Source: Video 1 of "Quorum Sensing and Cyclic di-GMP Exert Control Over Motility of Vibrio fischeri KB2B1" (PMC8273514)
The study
The authors compare how two wild-type isolates of the squid symbiont V. fischeri, ES114 (the long-used laboratory strain) and KB2B1, migrate through soft agar, and use genetics to ask what controls this behaviour.

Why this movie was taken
It is part of the first description of wild-type migration; Videos 1 and 2 go together as the strain comparison. The file has no descriptive caption and no strain label. It is most likely wild-type ES114, since the text ties Video 2 to KB2B1, but this is inferred. In the paper's motility assay, 10 µl of log-phase culture (OD600 0.2) is spotted on TBS medium with 0.25% agar and 35 mM MgSO4 and incubated at 28°C. One petri plate is seen whole-field, without fluorescence or other marker; contrast comes from the bacteria in the agar. Single panel, with no printed clock or scale bar; frame interval and total duration are not stated.

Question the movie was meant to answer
How does the bacterial population's extent and pattern on the plate change, if at all, over time after spotting?

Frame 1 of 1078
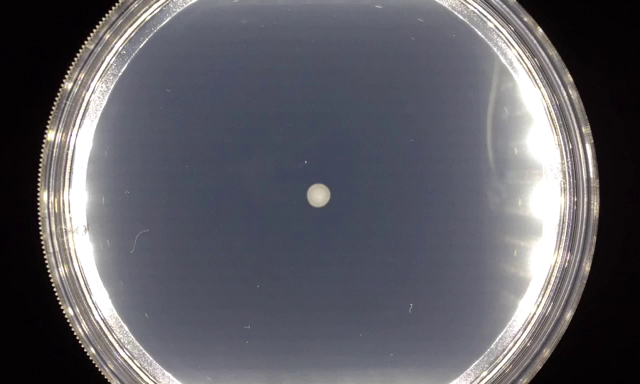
The system is a population of *Vibrio fischeri*, probably ES114, founded as one spot on soft agar. From other work, each cell swims with a tuft of sheathed polar flagella driven by sodium-powered motors, and magnesium, supplied here as MgSO4, promotes flagellation. At 0.25% agar the gel's pores are wide enough for cells to swim through. As cells consume tryptone-derived nutrients they create gradients, and chemoreceptors bias their swimming up these, toward unused medium. Spread through the plate therefore combines growth, motility and chemotaxis, and a non-swimming population would expand far more slowly. The movie tests how far, and in what pattern, this wild type migrates.

At this point the population is still confined to its founding site: a compact, nearly circular, sharply bounded spot, with no halo or ring of cells in the surrounding agar. Its width, roughly 4 mm if this is a standard plate, fits the footprint of a 10 µl drop. The spot is opaque, slightly more so at its centre, which is more than I would expect from a fresh OD 0.2 inoculum, so cells have perhaps already multiplied there before filming began. Sparse swimmers beyond the edge would scatter too little light to be seen, so migration may have started undetected.

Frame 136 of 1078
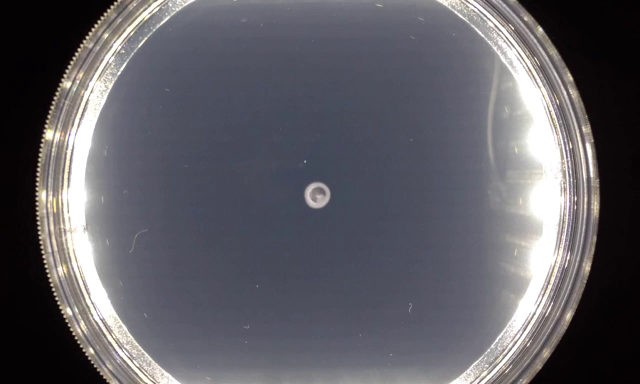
The population is rearranging within its founding site, from a filled disc to a ring, with little outward advance so far. The centre loses its opacity first, then a rim emerges and brightens steadily, leaving a dim middle with one off-centre dense patch. The outer edge has gained only about a tenth in diameter, and no separate band has entered the surrounding agar.

The early dimming probably reflects the drop soaking into the gel and cells dispersing downward, so my suggestion that the initial opacity meant prior growth now looks weak: much of it may have been the standing drop itself. Drying could have left cells at the drop's margin, but the continued brightening of the rim suggests that cells also multiply or gather there. Rim cells border unused medium, whereas central cells share what their neighbours have depleted, so growth and chemotaxis would both favour the edge. These frames cannot separate the two, and the ring alone does not yet demonstrate swimming.

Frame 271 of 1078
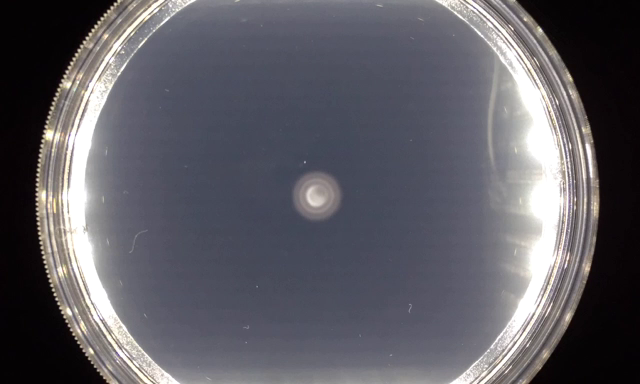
The population has broken out of its founding spot and is now migrating through the agar. After a short delay, a diffuse halo emerges past the old rim and advances evenly in all directions, nearly doubling the total diameter, to about 8 mm on a standard plate. Once moving, the front gains almost the same distance in each successive stretch. Steady, symmetric advance fits swimmers that grow, consume an attractant and follow the gradient they create; the earlier delay probably reflects multiplication until they depleted it enough locally.

A faint ring now lies inside the halo, just outside the dense core. In other work, *V. fischeri* in tryptone soft agar forms separate serine- and thymidine-seeking bands, so this may be a second band starting, though its attractant is unidentified.

The core fills in and becomes opaque, probably as cells left behind multiply. That weakens my suggestion that depletion kept the centre dim; sparse initial seeding there now seems likelier.

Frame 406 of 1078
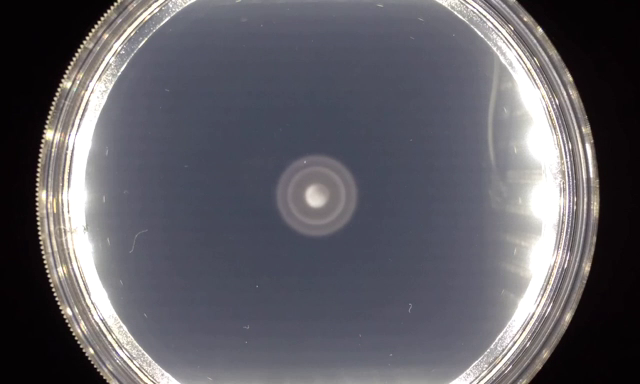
The population is now migrating as two concentric fronts, and the inner ring has become a travelling band. Since the last note the ring has sharpened and nearly doubled in diameter, but it moves outward at only about 70% of the pace of the leading edge, which reaches about 13 mm on a standard plate. The gap between the two bands has therefore been widening, to about 1.6 mm. A fixed deposit of growth would have stayed put, so this strengthens the two-band reading. The leading cells probably consume one attractant first, while those behind follow a second that the leaders leave unused; different cues would allow the different speeds. In other work the outer band follows serine and the inner thymidine, but nothing here identifies either.

The leading edge gains similar ground in each stretch, with no sign of slowing, as expected while cells replenish the front by growth and fresh medium lies ahead. Both bands stay circular, so nutrient supply and swimming appear even in all directions. The dense core hardly widens, probably because it holds cells that remained and multiplied; the haze between core and ring suggests the bands also leave cells behind.

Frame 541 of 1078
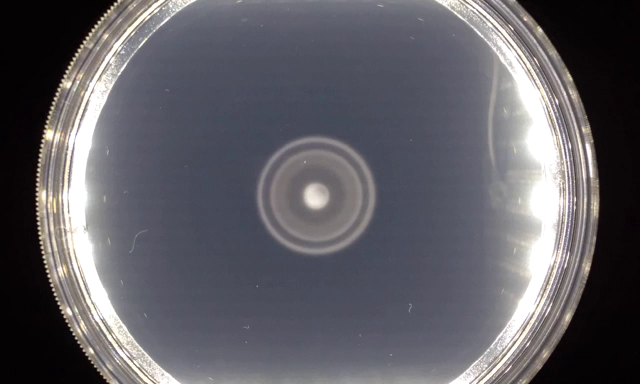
The outer front has condensed into a sharp travelling band, so the population now migrates as two distinct rings. Early in the interval the leading cells still form a broad, diffuse halo; they then concentrate at its margin while the zone behind them thins. Chemotaxis probably drives this: as the leaders deplete their attractant, the gradient steepens and draws trailing cells forward. Local growth adds cells but would not by itself clear that gap. As the band sharpens the front also speeds up modestly, from about 4 to nearly 5 mm of diameter per 100 frames, as a steeper gradient would predict.

The outer edge reaches about 19 mm on a standard plate. The inner band still falls slightly behind, so the gap widens from about 1.6 to 2 mm before levelling off. The two groups therefore do not yet keep a matched pace, which fits separate cues better than a rigid link.

Behind the inner ring, a turbid belt about 2.3 mm wide separates from the core in the second half of the interval. Its rear edge travels outward, opening a dimmer zone around the barely widening core. Its cells may be a third group swimming outward, or bacteria there may change and scatter less light a fixed time after the bands pass.

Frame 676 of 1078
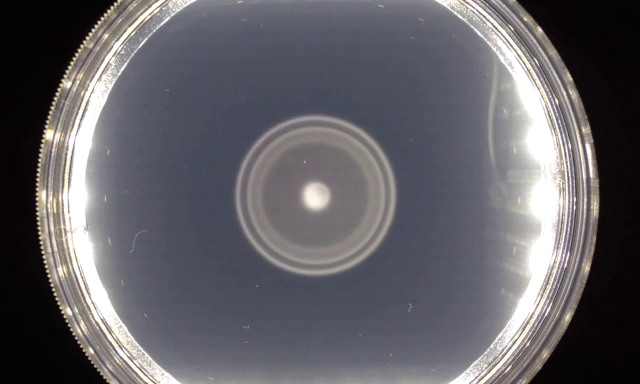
The population keeps expanding as a coordinated wave, with the turbid belt travelling behind the inner ring. The outer front gains equal ground in each stretch, about 5 mm of diameter per 100 frames, reaching about 26 mm on a standard plate, so growth and fresh attractant still sustain it. The inner ring stops falling behind and begins to gain on the leader, closing the gap from about 2 to 1.7 mm. Followers that first lag and then catch up are not rigidly tied to the leaders; their own gradient has perhaps steepened as their band filled.

The belt keeps a nearly constant width of about 2 mm while its rear edge sharpens and moves outward: its trailing side clears as its leading side advances. Its cells may be a third group following another cue. Alternatively, bacteria there may shrink and scatter less light as nutrients or oxygen run out, producing the same moving edge without cells leaving.

The region inside becomes more even, and near the core its haze slowly thickens, so cells probably remain there and still multiply after the belt has passed. The core hardly widens, so expansion depends on the migrating bands rather than its growth.

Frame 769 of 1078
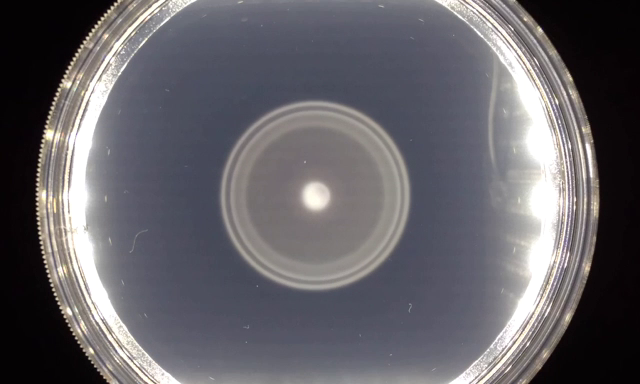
The population has settled into a nearly constant travelling wave: each patch of agar is crossed in turn by the leading band, the inner band and the turbid belt, and is then left with a haze of resident cells. The outer front advances evenly to about 30 mm on a standard plate, at close to its earlier pace, so unused medium still sustains swimming and growth at the margin.

The inner band edges closer to the leader, narrowing the gap from about 1.7 to 1.3 mm. The two bands are therefore not rigidly locked; cells following the second cue may simply move slightly faster, or the leaders may now alter it less.

The belt keeps its width as its rear moves outward with the fronts. That fits a third migrating group, but also cells that change at a fixed delay after the bands pass. The haze behind it helps a little: after dropping as the belt's rear goes by, it thickens again by about a fifth at places the belt has already left. So nutrients there are probably not exhausted, which makes permanent starvation a weaker reason for the belt's clearing. The wave seems to deposit bacteria that go on multiplying, while the core barely widens.

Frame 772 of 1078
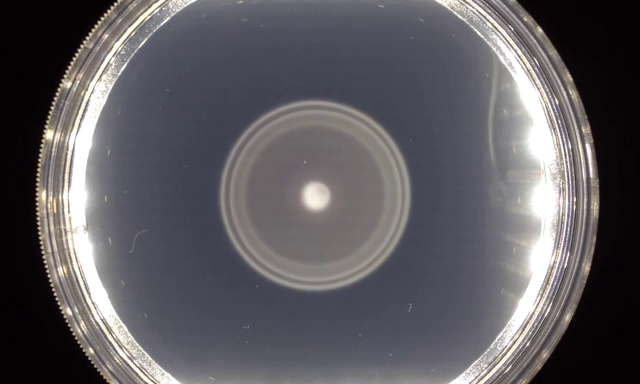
The population shows no new behaviour over these three frames. The leading band, inner band and turbid belt keep their order and spacing, and the front's gain is at most barely detectable, about what its earlier pace predicts for so short a step. The migrating structure is therefore stable on this timescale: cells probably keep swimming, consuming attractant and dividing within the bands, but their net advance is slow compared with the frame interval.

The whole field dims abruptly by about a tenth, uncolonised agar included, so this reflects lighting or exposure rather than bacteria leaving or dying. The interval is too short to test whether the inner band is still catching the leader, or whether the belt's rear moves because cells migrate or because they change in place.

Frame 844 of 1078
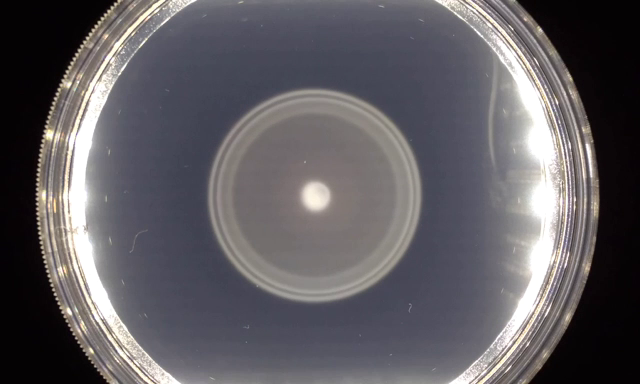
The migrating population keeps its layered structure while invading more agar, so swimming, growth and attractant depletion at the margin remain in balance. The outer band gains nearly equal ground in each stretch, reaching about 34 mm on a standard plate. It stays circular, with no sign that the leaders are running short of nutrients or sensing the plate edge.

The inner band goes on closing on the leader, taking the gap from about 1.3 to 1.1 mm, so the second group still moves slightly faster than the first. The turbid belt keeps its width as its rear moves outward. This again fits either a migrating third group or cells that change after a fixed delay.

Inside the belt the haze thickens further, by roughly a quarter near the core, so deposited cells probably continue to multiply. Around the core, a faint, differently tinted zone gradually spreads into this haze. The zone is slightly denser than the haze beyond it, so resident bacteria there may be accumulating or changing in size; a product diffusing from the core is also possible. The camera's colour processing could exaggerate so weak a tint.

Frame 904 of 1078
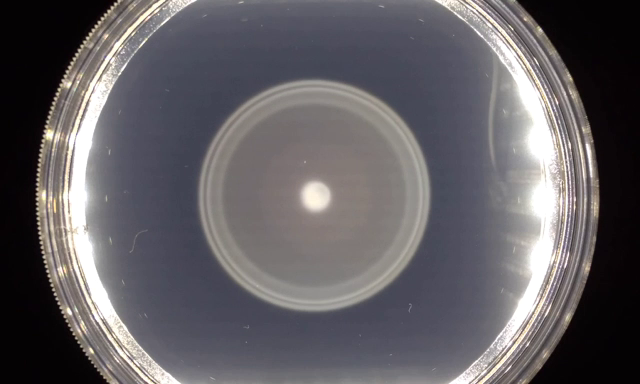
The population still advances as one travelling wave, so swimmers at the margin probably continue to find unused attractant and replenish their numbers by dividing. The outer band moves out evenly to about 37 mm on a standard plate, at essentially its earlier pace. The inner band is still approaching it, more slowly now, and trails by just under 1 mm; the second group is converging on the leaders' speed. The turbid belt keeps its width, and the core hardly changes in size.

The interior keeps thickening, and the faint, differently tinted zone around the core spreads steadily through it, reaching roughly 18 mm across. It widens faster than the outer front, and the haze within it is a little denser than the haze just beyond. Simple diffusion from the core should slow with distance, so this slightly favours resident cells changing in sequence, perhaps by multiplying further or by altering as nutrients or oxygen fall. The zone's edge is vague and the camera's colour processing may shape it, so a diffusing product remains possible.

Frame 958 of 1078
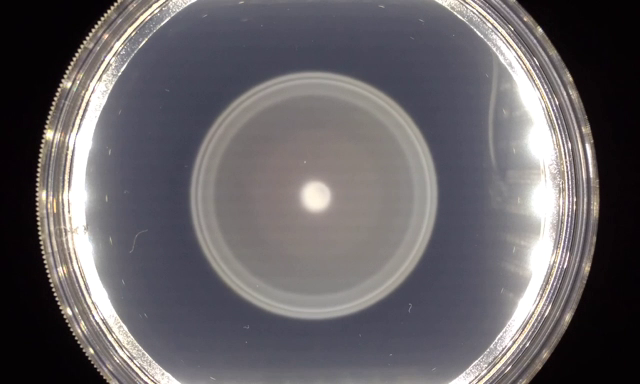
The population continues as the same travelling wave, so swimmers in the leading band probably still meet fresh attractant and replace by division the cells left behind. The outer band reaches about 40 mm on a standard plate, gaining nearly equal ground in each stretch. It stays circular well short of the plate wall, with no sign of slowing. The inner band closes only slightly further, to about 0.9 mm behind, so the two groups now move at almost the same speed. The turbid belt keeps pace, so each zone is probably renewed as the wave passes rather than depending on the old centre.

The core has scarcely widened, but the haze around it thickens by another 15% or so, suggesting that deposited cells still multiply. The faint, differently tinted zone spreads to roughly 21 or 22 mm across, again at least as fast as the front. This still leans toward deposited cells changing in sequence rather than a product diffusing from the core. However, the zone's edge is too vague, and its tint too uneven from side to side, for a firm speed.

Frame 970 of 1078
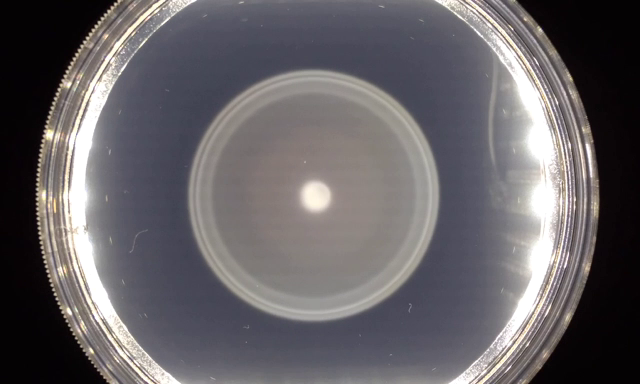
The population simply carries on as the same travelling wave. The outer band adds roughly half a millimetre in diameter on a standard plate, about what its earlier pace predicts, so swimming, attractant consumption and division at the margin probably remain in balance. The inner band and the rear of the turbid belt shift outward by a similarly small amount, leaving their spacing unchanged within what can be resolved. Such a short step cannot separate a migrating third group from cells that change after the bands pass.

The core does not widen. The tinted zone around it varies in outline between neighbouring frames by as much as any net spread, so no real advance can be claimed here. That flicker also makes my earlier speed comparison less secure, and with it the lean toward cells changing in sequence over a product diffusing from the core.

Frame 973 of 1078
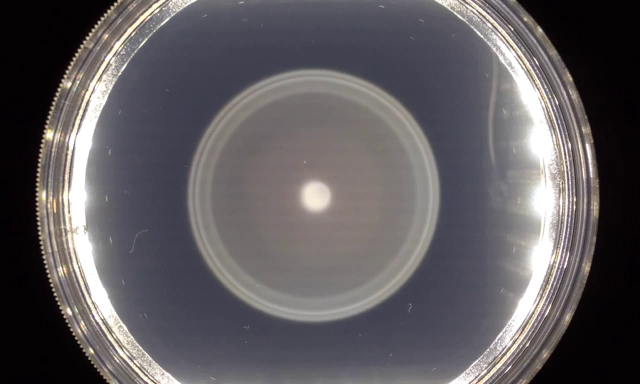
The population shows no new behaviour over these three frames. The outer band's edge moves out by at most a barely resolvable amount, about the 0.2 mm in diameter that its earlier pace predicts on a standard plate. That fits swimmers which are still consuming attractant and dividing at the margin, though so small a step cannot test it. The inner band and turbid belt keep their order and spacing, and the core stays the same size.

The whole field dims abruptly by about 8% and shifts in hue, uncolonised agar included, so the slight change in the tinted zone's hue and outline probably reflects lighting or the camera rather than the resident bacteria. It gives no further evidence for deciding between cells changing in sequence and a product diffusing from the core.

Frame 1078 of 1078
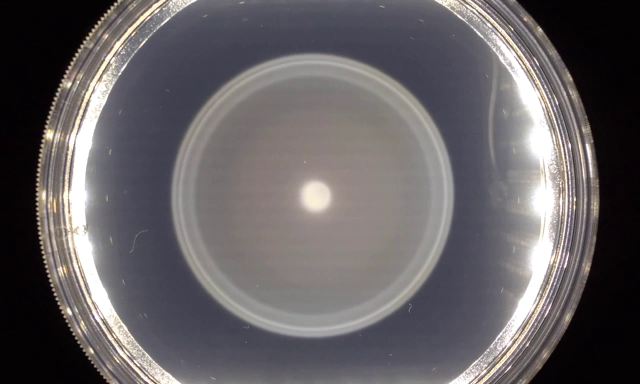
The population ends the movie still migrating as the same layered wave. Its outer band gains equal ground in each stretch, adding about 5 mm in diameter to reach roughly 45 to 46 mm on a standard plate, with no slowing. The leaders therefore probably still find unused attractant in the agar ahead and replace by division the cells they leave behind. The inner band now holds its distance at about 0.9 mm and the belt keeps its width, so the layers travel in step at last, but this still cannot show whether they are linked or merely matched in speed. The core has barely widened, while the haze around it thickens by roughly another third, so much of the biomass is probably added by cells growing where the wave left them. The tinted zone has spread somewhat, too vaguely to time or explain.

Overall, the population goes from a 4 mm spot, after a delay, to a circular territory about twelve times wider, led by two concentric bands. That pattern strongly suggests growth combined with chemotactic swimming, though proof would need non-motile and chemotaxis-defective controls, and the attractants remain unidentified.

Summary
*Vibrio fischeri* cells, probably wild-type ES114, appear to spread by combining flagellar swimming, growth and chemotaxis: bacteria deplete attractants, create gradients and follow them outward. Times can only be given as frames, and sizes assume a standard 90 mm plate. The population starts as a 4 mm spot (frame 1), which rearranges into a ring with little advance by frame 136. It breaks out as a diffuse halo from about frame 180, reaching about 8 mm by frame 271, with a faint second ring inside. By frame 406 both bands are travelling, at 13 mm; by frame 541 the outer one has sharpened. A turbid belt follows, its rear edge moving outward from about frame 470. The front speeds up modestly as its band sharpens, from about 4 mm of diameter per 100 frames before frame 406 to about 5 after frame 541, then holds that pace, reaching 45 to 46 mm at the end. Fresh medium therefore probably still sustains the leaders. The inoculation site stays dense and widens only slightly, while the haze left behind the belt steadily thickens.

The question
The movie answers the descriptive question clearly. The population's extent grows about twelvefold in diameter, after a delay, at a nearly constant rate once the outer band has formed, with no slowdown by the end (frames 541, 772, 958 and 1078). Its pattern changes from a filled spot (frame 1) through a ring and diffuse halo (frames 136 and 271) to two concentric bands (frame 406 onward) trailed by a turbid belt (clear by frame 541). It stays circular throughout.

The movie does not establish the cause. Chemotactic swimming is the likely explanation, but non-motile and chemotaxis-defective controls are absent. Absolute speed needs the frame interval. The companion Video 2, tied to KB2B1, looks very different: an opaque disc without paired sharp bands, whose rim turns granular and later sends out irregular flares. So two wild types can use the same kind of medium in different ways.

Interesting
First, the inner band lags, then catches up, then matches the leader. Its gap widens from about 1.6 mm (frame 406) to 2 mm (frames 541–600), narrows to 1.3 mm (frame 769) and 0.9 mm (frame 958), and then holds. The leaders may finally set the second group's pace. I am confident of the changing gap, not of linkage. Adding or removing serine or thymidine, and tracking receptor mutants, would test it.

Second, the turbid belt keeps a width near 2.2 mm while its rear travels outward (from about frame 470), yet the haze behind it then thickens again, more than doubling at fixed places by the end. The belt could be a third migrating group that leaves slower, still-growing cells behind, or cells could pass through a temporary change in size or number. Lasting starvation fits less well. Photoconverting labelled cells in the belt, with cell counts and oxygen measurements across it, would distinguish these.

Third, the core widens by perhaps a quarter, partly camera glare, while the fronts travel far. Its cells may be less motile, or simply lack gradients to follow. I am unsure which. Core and front cells could be compared for swimming and flagella, then re-spotted on fresh agar.

